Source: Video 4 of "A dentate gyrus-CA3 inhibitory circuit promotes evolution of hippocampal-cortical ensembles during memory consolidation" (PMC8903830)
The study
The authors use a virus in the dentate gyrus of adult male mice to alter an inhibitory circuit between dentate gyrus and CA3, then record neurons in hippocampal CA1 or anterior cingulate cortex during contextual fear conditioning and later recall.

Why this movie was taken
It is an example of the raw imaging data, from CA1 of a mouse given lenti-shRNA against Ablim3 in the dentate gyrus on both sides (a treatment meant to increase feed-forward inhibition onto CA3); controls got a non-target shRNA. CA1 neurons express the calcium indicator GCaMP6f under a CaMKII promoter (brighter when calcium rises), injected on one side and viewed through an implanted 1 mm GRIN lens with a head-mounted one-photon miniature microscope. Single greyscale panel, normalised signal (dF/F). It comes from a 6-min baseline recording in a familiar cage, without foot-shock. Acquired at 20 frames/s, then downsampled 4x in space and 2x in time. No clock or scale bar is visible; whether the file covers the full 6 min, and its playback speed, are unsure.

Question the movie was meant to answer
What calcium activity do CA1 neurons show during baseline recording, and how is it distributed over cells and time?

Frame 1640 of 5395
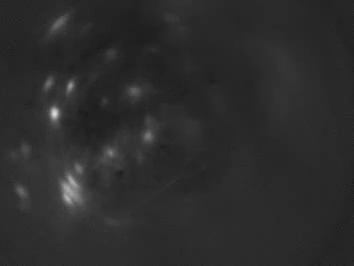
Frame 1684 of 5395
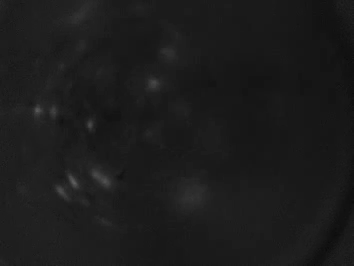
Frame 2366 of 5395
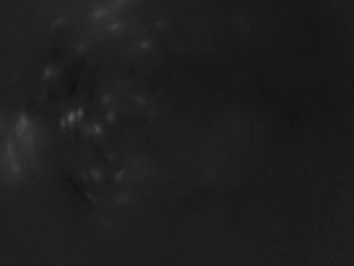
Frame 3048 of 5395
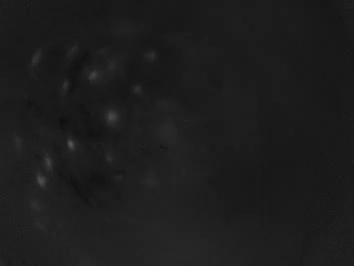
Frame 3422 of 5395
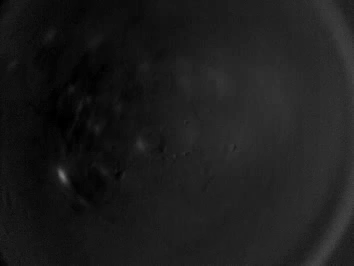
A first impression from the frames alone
One spatially dispersed assembly returns three times, about 1,400 to 1,500 frames apart. The packed lower-margin patch, the outer group and inner somata lit at 1640 are lit together again near 3160 and at 4588. The gaps are about 1520 and 1428 frames, some 95 to 101 s if a frame is 0.067 s. The distance between members argues against scattered light linking them. The small fixed mark near the lower margin was mostly dark around 1640 and bright at 4588, so the match survives different imaging states. A revisited place or action could provide the common input, but neither is visible. Three visits are too few to call the interval periodic.

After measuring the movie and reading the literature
Scattered CA1 cell group returns three times
During one six-minute recording in a familiar cage, the same scattered group of about a dozen hippocampal CA1 cells lit up together three times, which is what cells tuned to a place or action would do if the mouse repeated it, although its behaviour was not recorded.

What cannot be tested comes first. The movie has no record of position or behaviour, so why these cells fire together is inferred.

What is seen, in one mouse: of 220 CA1 cell positions, 12 exceed 2 SD in all three named episodes, where about one is expected. Five of the 12 sit in the bright lower patch, and the twelve reduce to seven sites at least 25 pixels apart. Asked which frames most resemble 1639, the images return 3151-3187 and 4591-4618, and the sheet shows them. The match survives removal of the patch. None of 5000 random triplets of real windows held twelve shared cells, and shifting tiles of the field in time gave at most three. A shuffle preserving each cell's and each moment's activity also fell short. Partial demixing left 15 of 220 components in all three episodes, with similar correlations. Neighbour bleed is reduced rather than removed, and an unseeded demixing failed.

The first reading needs narrowing. Membership is partial: the twelve are a core of 30-41 active cells, and the outer group changes. The assembly is not special: it is fifth in the triplet list, and 51 recurrent pairs stand against at most six by shuffling. The interval is not special: lags run from 300 to about 3900 frames, with a partial visit at 2629.

I also looked for order. Seventy-three cells peak in a similar order before and through visits one and two (rho 0.52, matched by 5 of 2000 random pairs), and the long same-direction diagonal exceeds all 100 shuffles. But with one cell per tile the order is not significant (p=0.10), visit three lacks it, reverse diagonals exceed chance too, and order over all recurrences is barely conserved. Order is suggestive only.

The likely cause is that the mouse returned to a place or repeated an action to which these cells are tuned (inference from established CA1 biology, about 75%). An internal state remains possible. Recurring states occur in all three other movies, including non-target CA1 and both ACC mice, so the test neither singles out place coding nor implicates the shRNA.

The source paper counts correlated pairs, including at baseline, but the ten figures and one form opened show no recurring states or sequences. The phenomenon is known: Rubin and colleagues recovered recurring CA1 and ACC states from activity alone and matched them to place and behaviour. What remains new is one more instance.

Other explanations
1) Internally generated sequence or internal state, independent of place and action: about 15%. For: nothing seen excludes it; visits 1 and 2 share an approach. Against: irregular lags, visit 3 lacks the approach, order weak. Decisive test (position and behaviour) cannot be run.
2) Optical artefact (neighbour bleed, movement, focus, brightness): about 5% for the recurrence as a whole. Against: survives removal of the patch, tile-shift nulls and partial demixing; background r=0.07 and fixed mark r=-0.03 with the assembly score. For: 5 of the 12 ROIs share the lower patch, and bleed probably inflates the raw cell and order counts.
3) Chance plus selection by eye: about 2%. 0 of 5000 random window triplets reach 12.
4) Effect of Ablim3 shRNA or abnormal synchrony: about 3%, poorly tested (one movie per group). Against: recurrences also in CA1 shNT.
5) A roughly 100-s oscillator: not supported.

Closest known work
Nearest: PMC6802184 (Rubin et al., Nat Commun 2019; opened in passages). Same: head-mounted microscope, GCaMP6, CA1 and ACC of freely behaving mice; recurring network states and ordered transitions found from activity alone, then matched to place and behaviour. Differs: rewarded linear track with tracking; here a familiar cage without tracking, and an Ablim3-shRNA mouse. Left as new: only this instance, not a new phenomenon.
PMC12933062 (Slettmoen et al., PNAS 2026; opened in passages). Same: CA1 cells with similar firing positions are not anatomically clustered in freely moving mice. Differs: two-photon, open arenas, no test of repeated visits in one movie. It also says some studies report small clusters.
PMC8903830 (source paper; opened): pair correlations, not recurring states.
PMC9640218 (E-Cannula; search result only): ripple-linked CA1 assemblies.

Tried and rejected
Ordered chain as a headline: demoted. All-ROI rho 0.52 (5 of 2000 random pairs as high) but one ROI per tile 0.34, p=0.10; visit 3 rho -0.29 and 0.11 on approach.
One-way order only: rejected. The longest reverse diagonal, 0.174, also beats all 100 nulls.
Periodicity: rejected.
Uniqueness: rejected, fifth in the triplet list.
Same membership at every visit: narrowed to 12 of the 30-41 ROIs active per episode.
Unseeded NMF: failed, not used. Seeded NMF reduced neighbour correlation only modestly.
The fixed mark as a sign of imaging state: its brightness is unrelated to the assembly (r=-0.03) and it is also bright at 2197 and 4555, so it is not evidence either way.
Not testable: position, behaviour, same mouse's other sessions, events finer than nine frames.
shRNA and shNT rates were not compared: one mouse each, different ROI counts.

